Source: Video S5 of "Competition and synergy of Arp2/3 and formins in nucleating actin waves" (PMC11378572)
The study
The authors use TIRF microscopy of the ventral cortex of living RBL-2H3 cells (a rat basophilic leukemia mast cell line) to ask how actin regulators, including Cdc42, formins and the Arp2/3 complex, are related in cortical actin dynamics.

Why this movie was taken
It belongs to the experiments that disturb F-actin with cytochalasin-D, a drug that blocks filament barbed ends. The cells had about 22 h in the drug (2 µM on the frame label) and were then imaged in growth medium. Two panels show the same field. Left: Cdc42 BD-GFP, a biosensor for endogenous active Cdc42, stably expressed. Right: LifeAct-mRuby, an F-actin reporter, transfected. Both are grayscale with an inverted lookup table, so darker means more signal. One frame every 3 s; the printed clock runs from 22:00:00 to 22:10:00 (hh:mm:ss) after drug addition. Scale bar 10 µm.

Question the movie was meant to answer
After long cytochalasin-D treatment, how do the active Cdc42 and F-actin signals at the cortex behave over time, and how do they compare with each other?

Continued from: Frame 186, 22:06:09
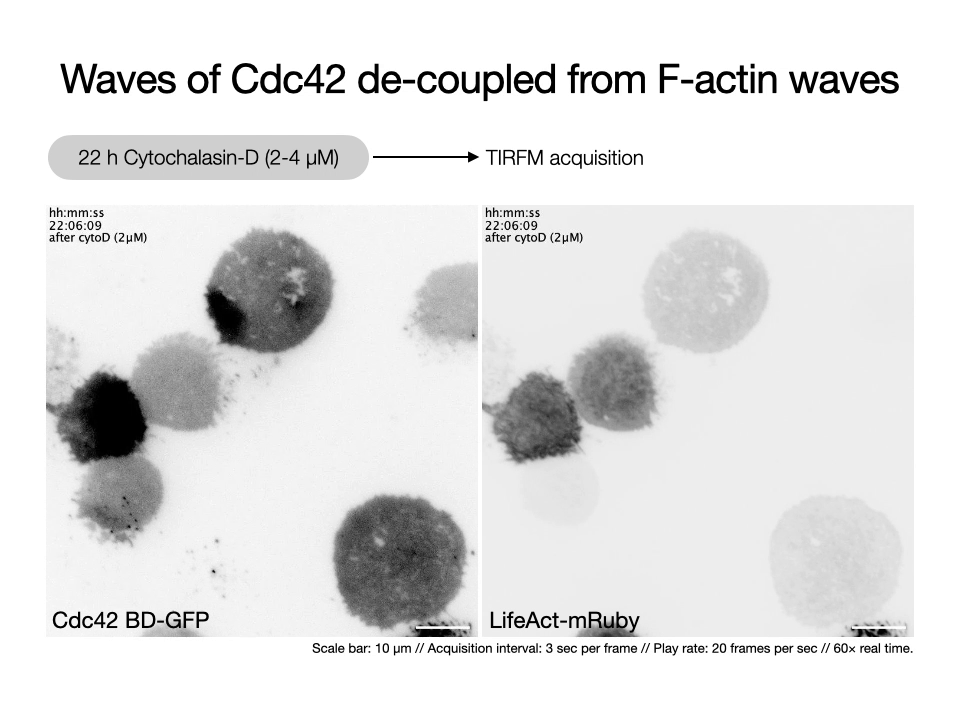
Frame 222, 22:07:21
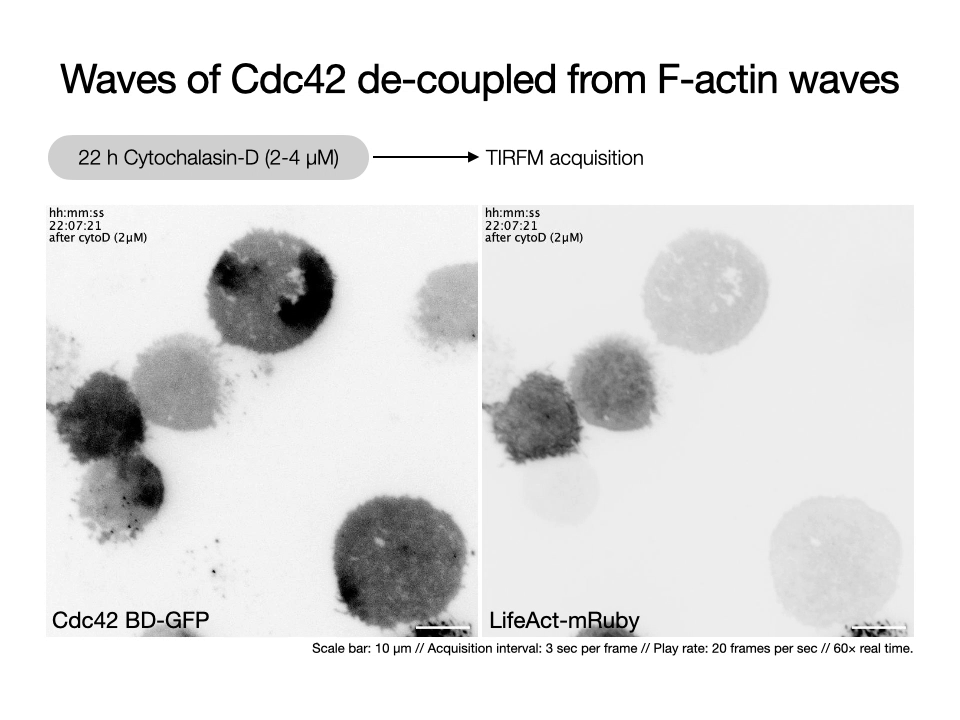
Active Cdc42 in the upper large cell now travels from interior to rim as well as inward. Its patch beside the neighbour gives way to smaller foci; by 22:06:33 one compact interior patch remains, and it reaches the top rim by 22:06:45, about 5 µm in 12 s, near the usual 0.4 µm/s. The lower margin then fires and fragments by 22:07:09. By 22:07:21 a far-rim crescent spans about 15 µm: a strong lower focus and weaker foci higher on the rim are present by 22:07:15 and fuse within 3 s, so several seeds built it. That rim last fired about 80 s ago.

The lower large cell fires its lower margin at 22:06:33, quiets, then re-ignites a flank by 22:07:21. The small cell re-fires between its contact and flank at 22:07:12, about 100 s after its last ignition, within its usual range of roughly 80 to 105 s.

The fringed cell surges strongly at 22:06:39 and again at 22:07:12, 30 and 33 s apart, a roughly regular rhythm. Its LifeAct texture shows no visible matching pulses, so uncoupling holds.

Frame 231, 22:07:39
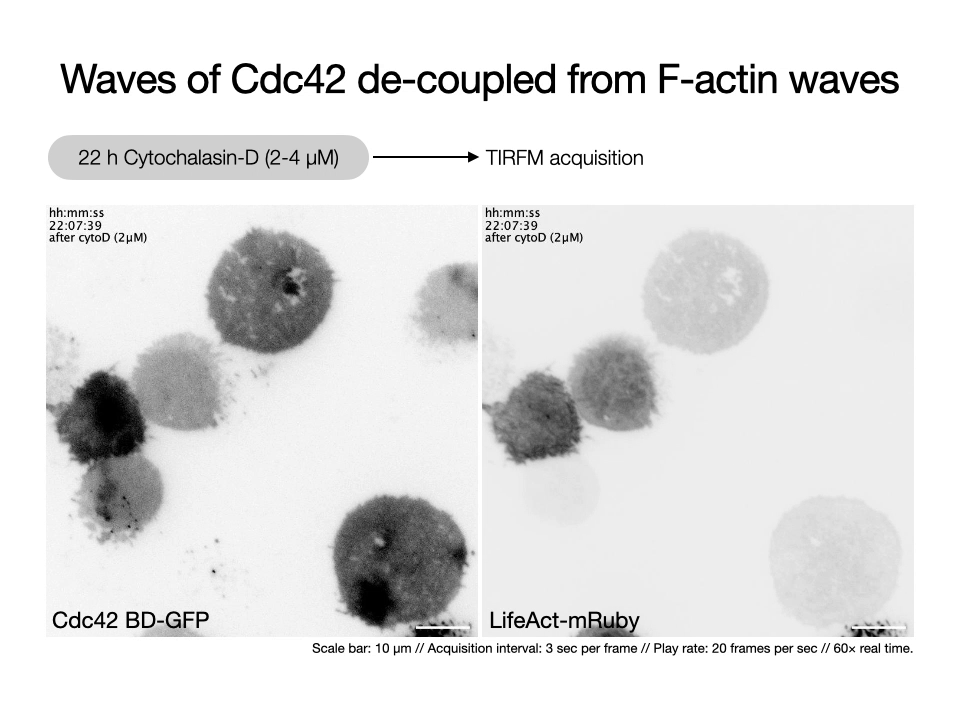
Active Cdc42 withdraws from the rim into the cell interior in several cells, as expected if spent rim membrane lets waves advance only into recovered cortex. In the upper large cell, the far-rim crescent moves inward and clears the rim by 22:07:36, leaving a shrinking patch that wraps the gaps. Where membrane is lifted from the glass, part of the wave may be out of TIRF view. In the lower large cell, the flank patch moves inward and broadens, about 5 µm in 18 s, while the opposite rim starts a small focus.

The small cell's wave leaves the contact-side flank, sweeps past the lower margin, and thins to a weak patch on the other side.

The fringed cell ignites beside its mid-sized neighbour by 22:07:27, and activity then spreads to its centre, so this surge travels as a wave. Its LifeAct shows no matching moving patch, which extends the uncoupling from pulse timing to wave position.

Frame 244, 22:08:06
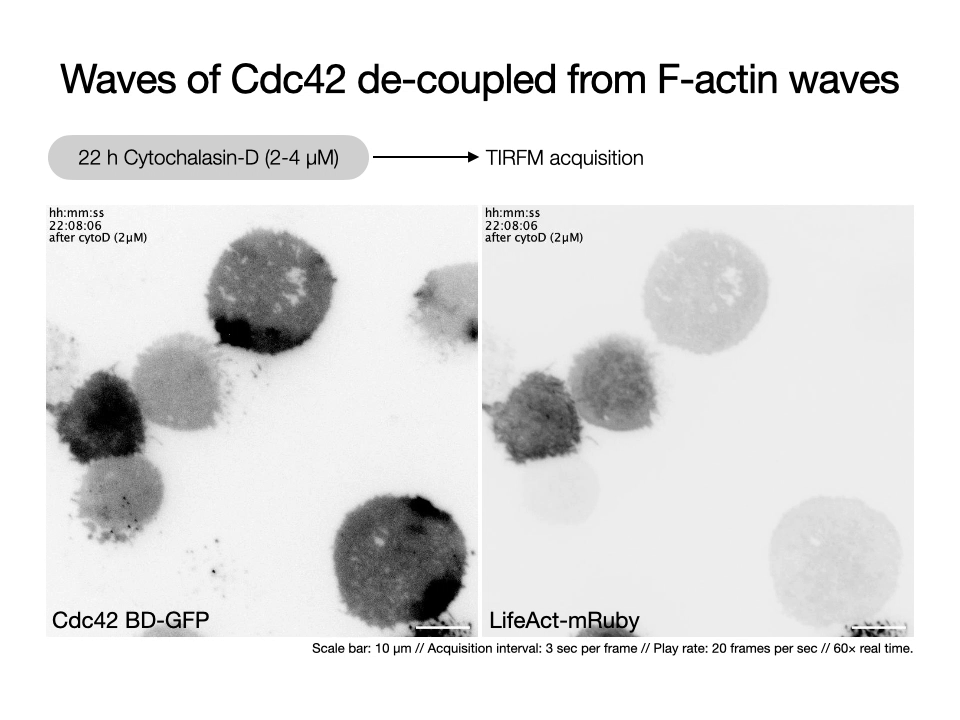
Active Cdc42 keeps moving into recovered membrane, and a nearly spent wave may again seed a strong one. In the upper large cell, the patch around the gaps almost dies by 22:07:42, leaving a faint streak that strengthens above them and reaches the top rim by 22:07:51, about a minute after that rim last fired. As it fades, a focus ignites on the lower margin at 22:07:57 and lengthens at both ends into a crescent of 15 to 20 µm by 22:08:06, about 0.6 µm/s at each end, so one focus spreading both ways is enough to explain it.

In the lower large cell, the inward-moving patch breaks into small foci and dies. The opposite rim focus expands into a strong patch that shifts toward the lower margin, while a separate top-rim focus ignites and travels to the shoulder.

The small cell's wave briefly strengthens at the far rim, then ends there. The fringed cell's activity shifts to the side facing its neighbours, then back toward its centre; its LifeAct texture stays in place, so uncoupling still holds.

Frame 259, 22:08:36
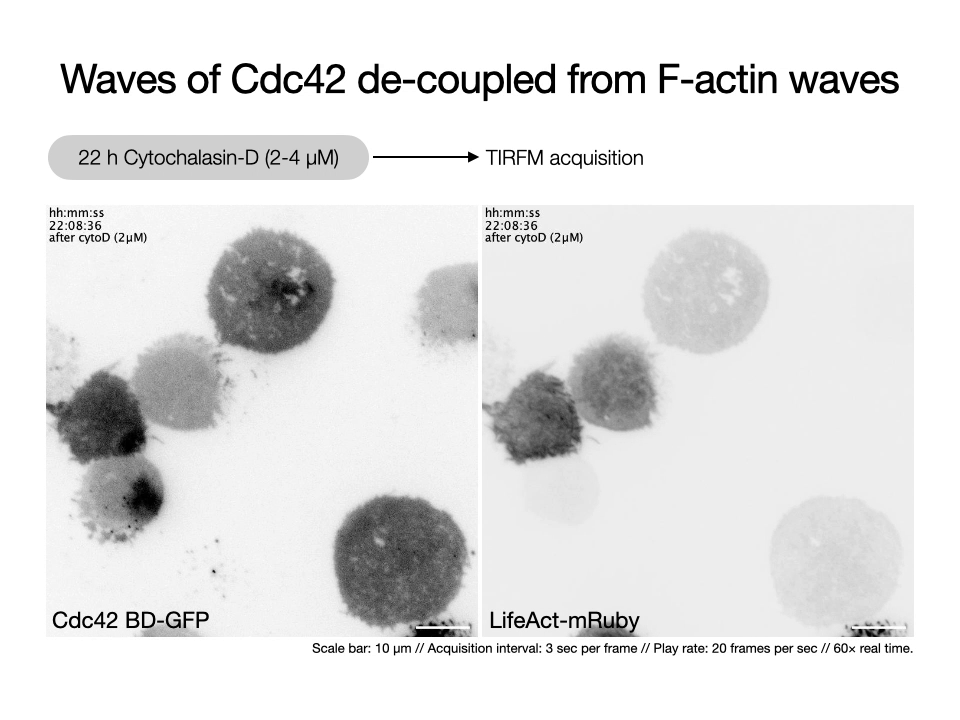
Active Cdc42 in the upper large cell splits, fuses again and burns out inside the footprint, as expected when each front can advance only into recovered membrane. The lower-margin crescent breaks up by 22:08:15. One patch climbs the neighbour-facing flank, about 5 µm in 9 s, then turns inward and fades, while a second sits lower on the opposite side and a separate far-rim focus strengthens. The latter two merge by 22:08:24, move inward and dwindle among the gaps, where lifted membrane may hide part of the wave.

The lower large cell loses its margin patch by 22:08:15. Its shoulder patch retreats inward and dies by 22:08:24, and the footprint then rests.

The small cell ignites strongly on its flank within 6 s, not directly beneath the contact, so that site is not its only initiator. The fringed cell's Cdc42 shifts toward its neighbours, then shrinks to a corner patch near the small cell; its LifeAct texture shows no matching shift, so uncoupling holds.

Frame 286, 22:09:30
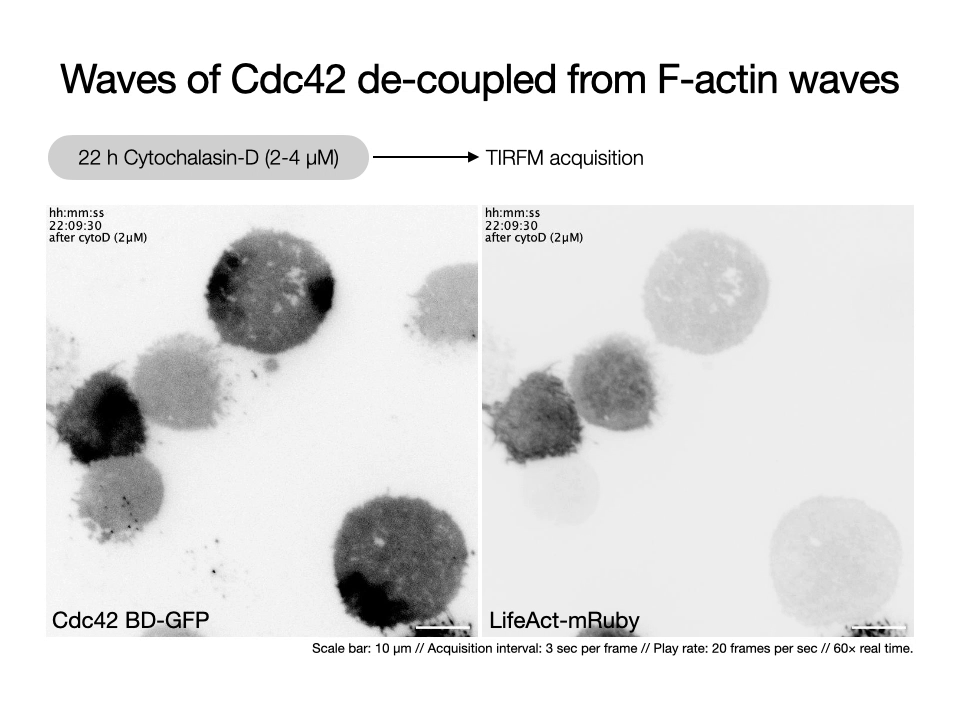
Active Cdc42 in the small cell again reaches the contact from a flank, as in its first wave: it passes beneath the contact by 22:08:54 and dies on the opposite side after 22:09:09, about 12 µm in 27 s, again near 0.4 µm/s. Membrane on both sides of the contact is active at 22:08:54, which could be coincidence or a contact signal.

In the upper large cell, the remnant among the gaps fades almost to baseline by 22:08:48. A new focus appears several micrometres away, above the gaps, at 22:08:54 and reaches the top rim by 22:09:03, so this wave probably ignited afresh rather than from the remnant. A lower-margin focus dies, the neighbour-facing flank ignites and activity climbs it, and the far rim fires by 22:09:30.

The lower large cell, rested for about 35 s, starts a small interior focus that may seed the lower-margin crescent at 22:09:18, which then gathers on one flank.

The fringed cell surges at 22:09:03, about 45 s after its last peak, and is rising strongly again by 22:09:30. Its LifeAct texture persists without visible matching pulses, so uncoupling holds.

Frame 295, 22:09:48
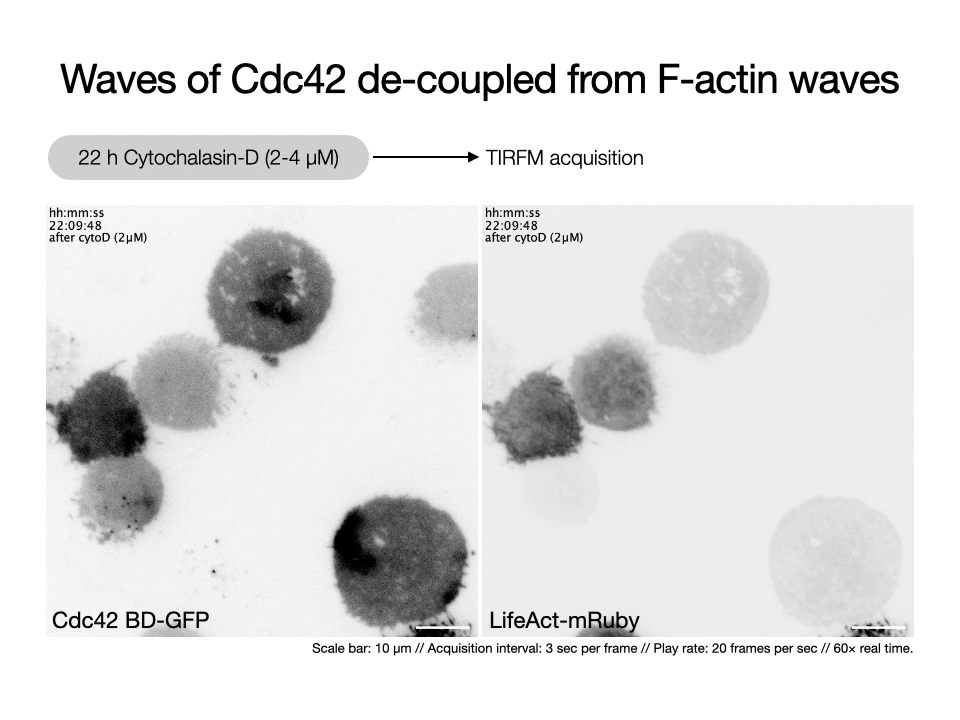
Active Cdc42 in the upper large cell retreats from two opposite rims at once, as expected when only the interior has recovered. The patch on the neighbour-facing side moves inward and breaks up by 22:09:42. The far-rim patch stays compact until then, reaches the gaps and thins to a central streak by 22:09:48, about 9 µm in 18 s, near the usual speed. Both rims are left at baseline.

In the lower large cell, the lower-margin patch contracts inward by 22:09:36. The flank rim beside it ignites within 3 s, joins the shrinking patch and grows into a crescent reaching the shoulder, so the old wave probably seeded its successor. A faint rim streak also creeps from the other end of the lower margin and becomes a patch on the opposite rim by 22:09:48, probably the same wave's second front. The small cell, quiet for about 35 s, shows a faint focus away from its contact.

The fringed cell's surge spreads from a central band over nearly the whole footprint by 22:09:36, then subsides within 12 s. Its LifeAct texture shows no visible rise or fall with it, so after nearly ten minutes Cdc42 still cycles without visible bulk actin waves.

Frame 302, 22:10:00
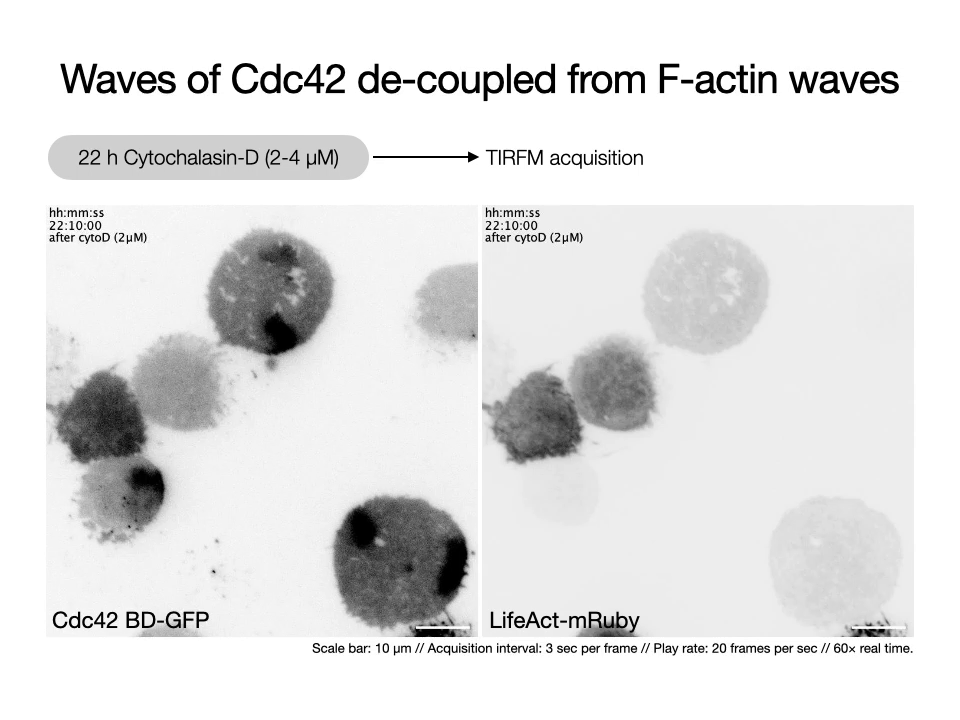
Active Cdc42 is still igniting new waves as the recording ends, so its cycle has not visibly run down in cytochalasin-D. In the upper large cell, the central streak shrinks to an interior focus by 22:09:54, which links to the lower margin and swells into a strong patch by 22:10:00, another nearly spent wave that seeds recovered membrane. A separate top patch appears by then.

In the lower large cell, the crescent leaves the flank and condenses at the shoulder, while the opposite rim focus grows into a band of roughly 10 µm. The small cell's faint focus moves about 4 µm toward the contact in 12 s, strengthening, so this wave began away from the contact.

The fringed cell's Cdc42 falls to an even, lower level while its strong LifeAct texture persists. Cdc42 therefore keeps patterning without matching bulk F-actin waves, probably through GEF feedback and delayed inactivation. Residual or fine actin may still contribute, especially where LifeAct is weak.

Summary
The ventral cortex of these RBL-2H3 cells behaves as an excitable membrane: active Cdc42 ignites locally, spreads, switches off and recovers. Over ten minutes in cytochalasin-D, the two large cells repeatedly produce compact Cdc42 patches whose local speed is typically 0.4–0.5 µm/s, with faster stretches approaching 1 µm/s, the speed reported for stimulated RBL cells (PMC5762918). Fronts converge and die (22:03:24–22:03:51), split (22:05:03), and retreat from spent rims into the interior (22:07:36, 22:09:48). Each cell has its own tempo: rim membrane re-fires after about 70 s in the upper large cell and about two minutes in the lower one, the small cell sweeps its footprint every 75–105 s, and the fringed cell surges every 30–54 s, with weaker local pulses between. A cell at the field edge fires in three bouts separated by silences of about two minutes or more. The mid-sized cell loses its band within about 24 s and then stays mostly quiet. LifeAct texture changes slowly while its overall signal declines, probably partly by bleaching, and new Cdc42 patches are still present at 22:10:00. Probably GEF-driven positive feedback starts each pulse and delayed inactivation, perhaps through GAPs, ends it; neither is labelled here.

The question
The movie answers this partly, with a clear descriptive result: cortical Cdc42 keeps forming pulses and travelling waves after 22 h of drug, while LifeAct shows no visible matching waves. The large cells show this at 22:05:48, 22:08:06 and 22:10:00, but their LifeAct is weak. The fringed cell is the better test: its LifeAct is strong, yet does not visibly follow the Cdc42 surge at 22:03:15 or its decline by 22:05:48 and 22:10:00. The reporter can show waves: in a companion movie with no drug label, local LifeAct swings by about 50% as Arp3 waves pass, against about 5%, noise included, in the fringed cell here. The uncoupling is strong but not absolute. Averaged over many surges, the fringed cell's LifeAct rises by under 1% about 6–9 s after Cdc42, more than shifted-time controls, so a trace of actin response may survive. Large F-actin waves therefore seem unnecessary for Cdc42 patterning; residual actin could still contribute. This field has no untreated or washout comparison, so it cannot show whether the drug changed the tempo; in other work latrunculin affected RBL waves much as hyperosmotic treatment did, which lengthened their period but not their speed (PMC5762918).

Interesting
1. The cell with most LifeAct has the fastest tempo and the broadest surges, the mid-sized cell is mostly quiet, and weak-LifeAct cells form sharp patches. Retained actin, LifeAct itself or Cdc42 sensor level might set tempo and shape; display saturation may also hide compact waves in the fringed cell. Low confidence, with so few cells. Test: vary LifeAct and sensor levels, use another actin probe, and add latrunculin.

2. Rim stretches of 10–20 µm fill within about 10 s. Some lengthen at both ends from one focus at 0.6–0.7 µm/s (22:05:21, 22:08:06), others fuse from several foci (22:07:18). Such variable speed would fit a phase wave, in which neighbouring membrane fires in sequence without material spreading, as proposed for mast cells (PMC5762918). Moderate confidence in the events, low in the cause. Test: image faster and trigger Cdc42 locally with an optogenetic GEF at set times after a wave.

3. Nearly spent interior remnants sometimes precede strong new patches (22:04:45, 22:10:00), but the one fading by 22:08:48 was nearly gone before a new focus appeared elsewhere. Small active clusters may persist until neighbouring membrane recovers. Low to moderate confidence; independent ignition remains possible. Test: co-image a candidate GEF, or locally inactivate Cdc42 at the remnant.

